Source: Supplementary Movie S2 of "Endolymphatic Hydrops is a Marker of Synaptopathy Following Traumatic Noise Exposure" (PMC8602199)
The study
The authors expose awake 4- to 6-week-old CBA/CaJ mice to 2 h of band-passed noise (8-16 kHz) at different intensities, or to no noise. They then use optical coherence tomography (OCT) to measure endolymph volume in the living cochlea, and in other mice count inner hair cell synapses a week later.

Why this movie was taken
It follows one mouse exposed to 100 dB SPL noise; a companion movie shows 95 dB SPL. The mouse is anaesthetised and the left middle ear bulla opened, leaving the bony capsule intact. Each frame is a single OCT cross-section (x and z) of the apical turn, near the 9 kHz place. There is no stain: grey level is light scattered back by tissue, and fluid spaces look dark. The paper says Reissner's, basilar and tectorial membranes can be resolved in such images, but no structure is labelled in the frames shown. The green clock gives time since noise ended, from 3 h 1 min to 6 h 46 min. No scale bar.

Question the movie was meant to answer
Do the position of Reissner's membrane and the size of the fluid space it borders stay the same or change in the hours after this exposure, and if they change, how?

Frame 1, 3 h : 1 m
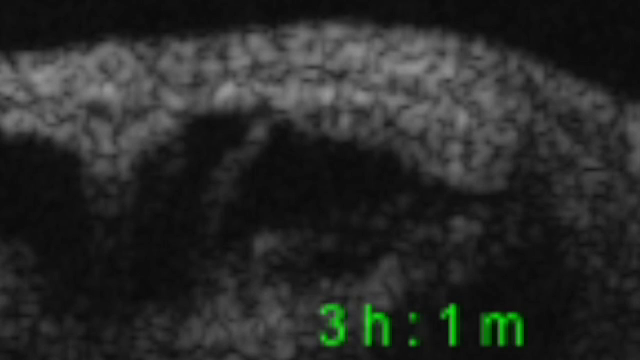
The apical turn of the cochlea is seen here through its intact bony capsule, the bright, thick arch. My identifications come from anatomy, since nothing is labelled. Reissner's membrane, a two-cell-thick sheet, is probably the faint oblique strand leaving the inner face of the arch. It separates the dark scala vestibuli, filled with sodium-rich perilymph, from the dark scala media, filled with endolymph and lying between the strand and the lateral wall. The grainy tissue below probably includes the spiral limbus, organ of Corti and basilar membrane.

In other work, the stria vascularis keeps endolymph high in potassium and at about +80 to +100 mV, which drives current through hair cells. Because Reissner's membrane is thin and compliant, its position reports endolymph volume. Loud noise is thought to load the system with potassium and overdrive inner hair cell synapses, so water could follow osmotically into endolymph. The movie tests whether that happens hours after 100 dB SPL.

At 3 h 1 min the membrane looks continuous, with no visible rupture, and seems to bow gently toward scala vestibuli. Scala media is open and wide. That could mean early endolymphatic hydrops, but without a pre-noise image of this ear, it serves only as the baseline for later frames.

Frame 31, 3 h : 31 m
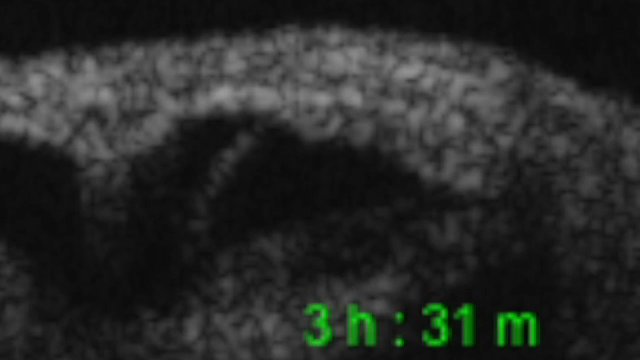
Endolymph probably gained a little volume over this half hour. Reissner's membrane is still a continuous sheet bowed toward scala vestibuli, and its lower half has moved further that way, by roughly a sixth of the perilymph gap between it and the bony spur. The sheet wobbles from image to image, but from about 3 h 22 min its lower half mostly stays on the scala vestibuli side of its starting course, while its upper part has moved much less. The bone's inner contour has kept its shape, so drift of the section does not readily explain a shift confined to the membrane. The less distinct edge of the probable spiral limbus more likely reflects speckle than tissue damage.

A thin, compliant membrane displaced away from the organ of Corti suggests that water and ions are entering endolymph slightly faster than they are cleared. That would suit slow osmotic uptake after noise, though one cross-section shows neither ions nor total volume, and a small pressure difference between the scalae would act similarly. Nothing suggests drainage.

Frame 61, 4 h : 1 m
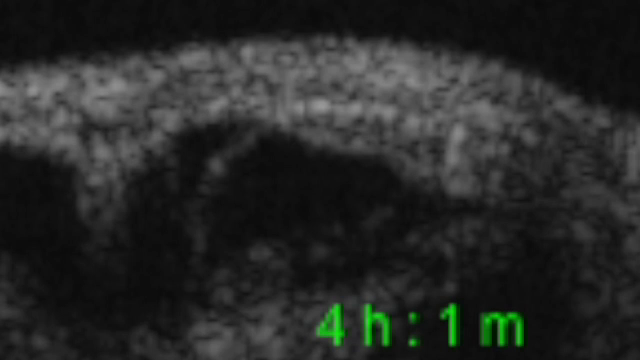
Scala media becomes slightly fuller over this half hour. Reissner's membrane rounds in its upper half, which moves toward scala vestibuli by roughly a tenth of the perilymph gap, while its lower half roughly keeps the position it had reached. After a straighter moment around 3 h 40 min the rounder shape recurs from about 3 h 46 min and is still there at 4 h 1 min. Extra fluid behind a thin sheet held at its edges would produce that shape, so the membrane is probably yielding to a small endolymph gain or a slight pressure difference.

The movement is only a little larger than the membrane's frame-to-frame wobble, but it persists, and the bone's inner contour has not changed shape with it. The contact with the bone also seems to have crept toward the spur. The patchier probable limbus and organ of Corti region is no evidence of injury, because speckle alone changes it.

The slowness would suit gradual osmotic uptake of water, perhaps following retained potassium, though OCT cannot show ions.

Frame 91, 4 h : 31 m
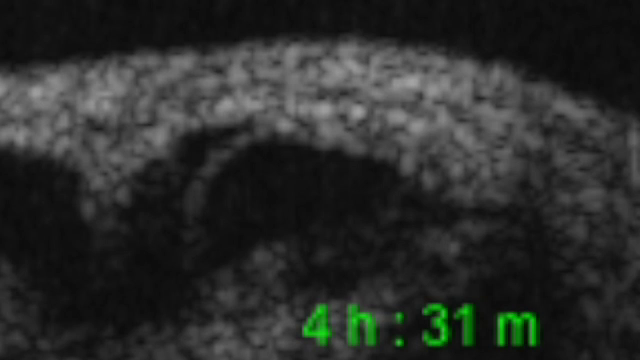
Scala media keeps filling. Reissner's membrane ends this interval as a rounder arc, and its whole visible length now lies further into scala vestibuli, so that the perilymph wedge beneath the bone is narrower. The distance from the upper sheet to the bony spur is roughly a fifth less than at 3 h. The bow noted at 4 h 1 min has therefore been kept and extended, which strengthens the idea of a real endolymph gain.

The path was uneven: the membrane looked straighter around 4 h 4 min and 4 h 19 min. Potassium and water would not plausibly swing back and forth within minutes, so that wobble is probably sampling on top of a slow drift of the sheet. The bone's inner contour has stayed in register, so movement of the section is unlikely to account for the drift.

Water is probably still entering slightly faster than the epithelium clears ions; a pressure difference between the scalae would bend the sheet similarly. The membrane's lower part is faint near the probable limbus, but this is weak signal and not evidence of rupture: the membrane has not collapsed.

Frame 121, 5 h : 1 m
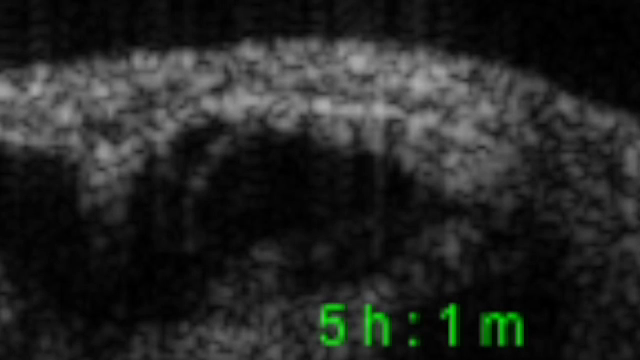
Endolymph probably gained slightly more over this half hour, though the last image alone hides it. Reissner's membrane still bows toward scala vestibuli, and in most images from 4 h 49 min to 4 h 58 min its upper and middle parts lie a little closer to the bony spur than at 4 h 31 min. The membrane looked straighter around 4 h 46 min, rounded again by 4 h 55 min, and at 5 h 1 min stands back near its 4 h 31 min course. One image is within the wobble, so I give more weight to the group before it: the slow gain is probably continuing.

The membrane is now faint and broken into patches, but the bony capsule's speckle has changed and shadow-like streaks cross the section, so signal loss is likelier than a tear. The sheet's retained curve fits that reading.

Ion and water entry into endolymph therefore probably still slightly exceeds removal. In other work, guinea pigs with an ablated endolymphatic sac showed scala media widening over 90 min or more after a vasopressin-receptor drug, without rupture of this membrane (PMC7378199), so gradual yielding without a tear is plausible.

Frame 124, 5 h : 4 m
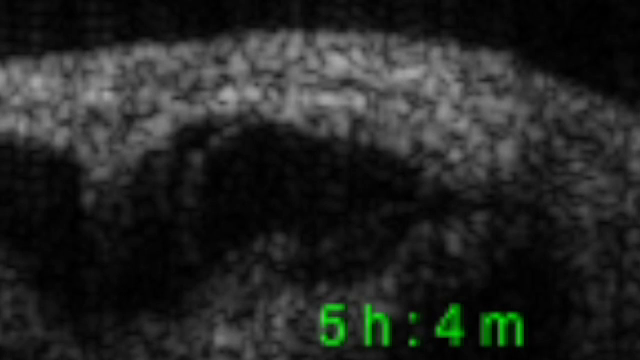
Reissner's membrane lies closer to the bony spur than three minutes ago in its upper part, by about a fifth or more of the remaining perilymph gap, while its middle part has moved less. Endolymph is unlikely to have gained that much in three minutes, since a shift of this size took more than an hour before. The sheet at 5 h 1 min stood back from the course it held at 4 h 58 min, and the section and its speckle have shifted, so part of the step is probably sampling. Its direction nevertheless continues the slow bowing into scala vestibuli, with scala media open on one side and a narrower perilymph wedge on the other.

The lower part of the membrane remains hard to follow although the streaks have largely gone, so they were probably not the main reason it looked patchy at 5 h 1 min. A two-cell-thick sheet running nearly parallel to the light beam returns little light, which is a likelier cause. A tear can't be excluded where the sheet is invisible, but the visible part has not collapsed, and nothing suggests that endolymph is draining.

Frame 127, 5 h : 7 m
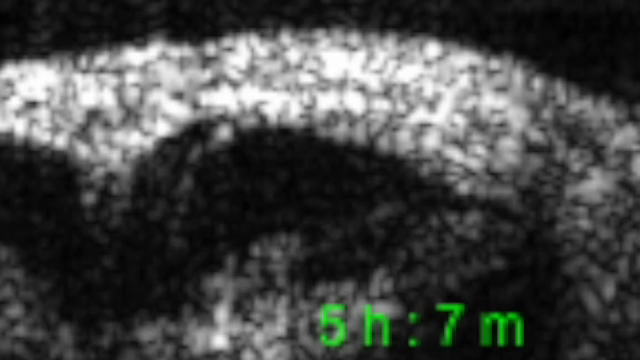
Endolymph volume shows no detectable change over these three minutes. The upper part of Reissner's membrane still leaves the inner face of the bone and slants down close to the bony spur, with scala media open beside it. It looks a little straighter and lies slightly nearer the spur again, but within the wobble seen before. It has not fallen back toward its 5 h 1 min course, which makes the closer position less likely to be a one-image accident, and there is no drainage.

Bone, deep tissue and background all brighten together. The capsule cannot change its scattering that fast, so this is signal recovery or a display change, and the brighter patches in the probable limbus and organ of Corti region are not evidence of swelling or injury.

The lower membrane stays difficult to trace even in this brighter image. That fits a thin sheet lying nearly along the beam, as I suggested at 5 h 4 min, though it does not exclude a local gap. The standing upper sheet argues against collapse. Set against its course at 3 h 1 min, it has given up much of the perilymph space to scala media, so endolymph has probably gained volume over these two hours.

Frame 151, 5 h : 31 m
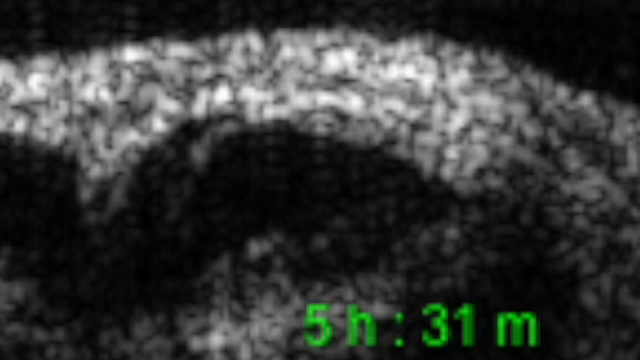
Endolymph volume shows no net change over this interval. Reissner's membrane bows toward scala vestibuli along much the same course, leaving the perilymph gap beside the bony spur a little over half its width at 3 h. The clearest view comes at 5 h 19 min, when the sheet can be followed as one smooth, curved strand from the bone well down toward the probable limbus. That makes a tear in this stretch less likely, although its lowest part and attachment remain unseen. The membrane almost vanishes at 5 h 25 min as bone and deep tissue dim, but its upper part is back at 5 h 28 min with the bone no brighter. Speckle or a slightly different section therefore contributed to its loss, and the membrane itself had not gone.

The sheet moved toward the spur up to about 5 h 7 min and has now held for some 25 minutes. Ion and water entry may be coming closer to clearance, or the stretched sheet may be resisting further displacement; position alone cannot separate these. It has not begun to return toward the organ of Corti, so the added endolymph has not visibly been cleared.

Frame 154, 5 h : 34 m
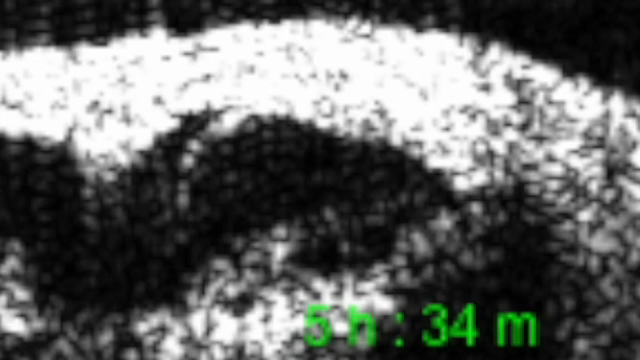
Endolymph volume shows no convincing change over these three minutes. The upper part of Reissner's membrane turns more sharply away from the bone and then drops almost straight down, so its shoulder sits slightly further into scala vestibuli. Its fainter lower part has not followed, and may even lie slightly nearer scala media. A real gain in endolymph should push the whole free sheet outward and persist, whereas this is a change of curve no larger than the earlier wobble, with the capsule itself slightly shifted. I therefore don't count it as renewed swelling.

Bone and deep tissue brighten together, to saturation in the capsule, so the narrower-looking perilymph wedge and the denser probable limbus and organ of Corti region are not evidence of tissue change. The membrane appears as a beaded strand, probably speckle rather than perforations. Ion and water entry into endolymph probably still roughly matches clearance, with no sign that any swelling is resolving.

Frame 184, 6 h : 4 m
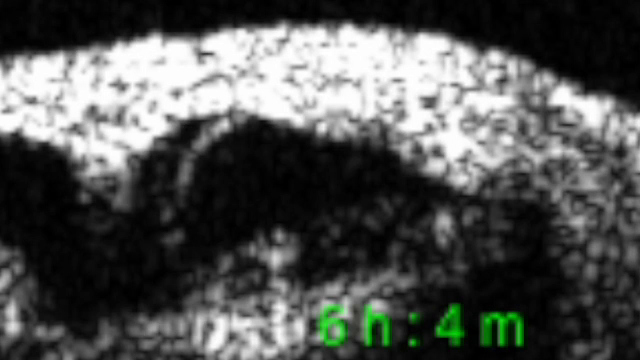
Endolymph volume shows no sustained change over this half hour, so whatever volume it has gained has not begun to clear. Reissner's membrane keeps its rounded bow toward scala vestibuli along much the same course, leaving scala media wide open and the perilymph gap beside the bony spur near half its width at 3 h. The sharper shoulder at 5 h 34 min has not advanced; the sheet now reads as a smoother arc, which supports treating that kink as speckle.

At 5 h 52 min the membrane could be followed almost to the probable limbus, so a large gap low in the sheet is now less likely. At 6 h 4 min its upper and middle parts form one clear, continuous curve, with only the lowest stretch breaking into patches. The band that stands out beneath the probable organ of Corti may be the basilar membrane, emerging from glare rather than moving.

Ion and water entry into endolymph probably roughly matches clearance for now. Because the sheet stands well away from its course at 3 h, this fits a swollen plateau better than a volume that never changed.

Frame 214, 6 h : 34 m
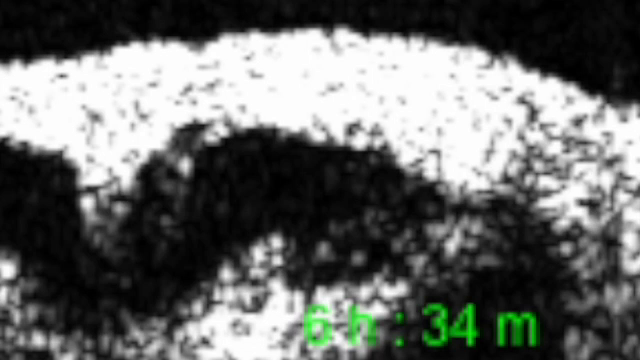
Endolymph volume again shows no sustained change, and scala media is still wide with no sign of drainage. The upper part of Reissner's membrane leaves the bone and crosses the perilymph space close to where it did at 6 h 4 min. The sheet looked straighter at 6 h 13 min, with its lower part slightly nearer scala media, but curved again by 6 h 19 min, too fast and brief for a real loss of fluid.

The lower membrane, clear over much of its length at 6 h 4 min, has disappeared although bone and deep tissue are no dimmer, so overall loss of signal cannot be the main cause. Section drift or the sheet's steep angle is likelier, and at 6 h 13 min it was traceable well down. Any brightening of the limbus and organ of Corti region follows the general brightening and is not injury.

Ion and water entry into endolymph probably still roughly matches clearance. The sheet has stayed well into scala vestibuli for over an hour, so the added volume is being held rather than removed.

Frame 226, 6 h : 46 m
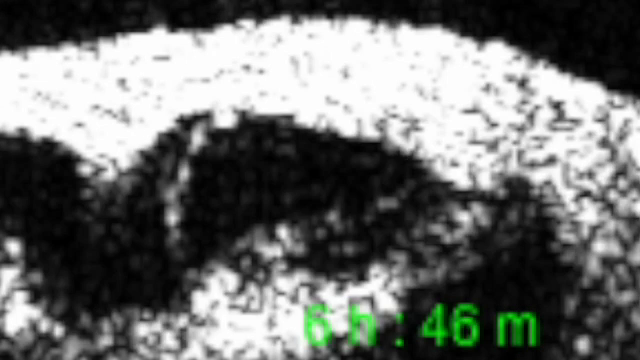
Scala media is at its widest as the movie ends. Reissner's membrane, barely traceable at 6 h 34 min, is visible from 6 h 40 min as a steep strand, straighter than before, running from the bone almost to the probable limbus. The bony spur beside it shortens at the same moment, so the section has shifted, and neither the sheet's return nor its straighter shape can be taken as movement or repair. Since the sheet shows well at this steep angle, steepness alone did not hide it, as I suggested at 5 h 4 min. A lasting tear or collapse is now unlikely in this plane, though the lowest attachment is still faint.

From 3 h 1 min to 6 h 46 min the sheet moved into scala vestibuli, and the perilymph gap between it and the spur fell to about half. Most of that happened by about 5 h 7 min, with little further movement and no recovery. The bone's inner contour and the probable limbus shifted far less, so endolymph probably gained volume in the hours after noise. Osmotic entry of water after retained potassium is a plausible cause that the movie cannot show, and without a pre-noise image the swelling present at 3 h is unknown.

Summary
The stria vascularis keeps endolymph rich in potassium, and Reissner's membrane separates it from perilymph. Because this sheet is thin and compliant, its position reports endolymph volume. From image to image it wobbles, but over the whole movie it makes a slow, cumulative shift into scala vestibuli.

At 3 h 1 min the membrane slants from the capsule, gently bowed, with a broad perilymph space between it and the bony spur. Its lower half moves first, then its upper half rounds outward, and by 4 h 31 min the whole visible sheet lies further into scala vestibuli. By 5 h 7 min its upper part stands closer to the spur, and it stays there. At 6 h 46 min it is steeper and straighter, and the space is about half its starting width. The bone's inner contour and the probable limbus moved much less. Scala media therefore probably gained endolymph, perhaps through osmotic water entry following retained potassium. The membrane never collapsed, although it was often partly invisible.

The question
Reissner's membrane did not hold its position: it moved away from the probable limbus toward scala vestibuli, widening scala media and narrowing the perilymph space. Compare 3 h 1 min with 4 h 31 min, 5 h 7 min and 6 h 46 min. The perilymph gap beside the upper sheet narrowed by about a fifth of its starting width per hour until about 5 h 7 min, then only about a twentieth per hour, and no recovery appeared. In the companion 95 dB movie the sheet is straight from the start and stays in place for nearly four hours. That makes anaesthesia or the opened bulla alone a less likely cause here and fits hydrops that is already present or beginning at 3 h and grows afterwards.

Section drift and speckle probably explain the brief wobbles and may exaggerate the shift, since the sheet's apparent contact with bone also moved. One plane in one mouse per level, without a pre-noise image, cannot establish volume or prove that noise was the cause.

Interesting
1. The shift is fast early and slower later. Fluid entry may be nearing balance with clearance, or the sheet may be stiffening as it stretches. Confidence is moderate for the slowing and low for the cause. Repeated volume scans from before noise until recovery, with an unexposed mouse under the same anaesthesia, would test this.

2. The membrane's contact with bone moves toward the spur, and the sheet ends straighter instead of rounder. Swelling may press its upper edge against the capsule, hiding the true attachment, or the section may have moved along the spiral, as the shortened spur from 6 h 40 min suggests for the final images. Confidence is low. Three-dimensional OCT registered to the bone, followed by histology, could separate these.

3. The probable limbus and organ of Corti region shows little displacement while Reissner's membrane moves. The more compliant boundary may absorb most of the added volume, sparing the basilar membrane. Confidence is moderate for the contrast but low for the mechanical explanation. OCT vibrometry with measured endolymph injections could test whether the basilar membrane's position or motion changes.

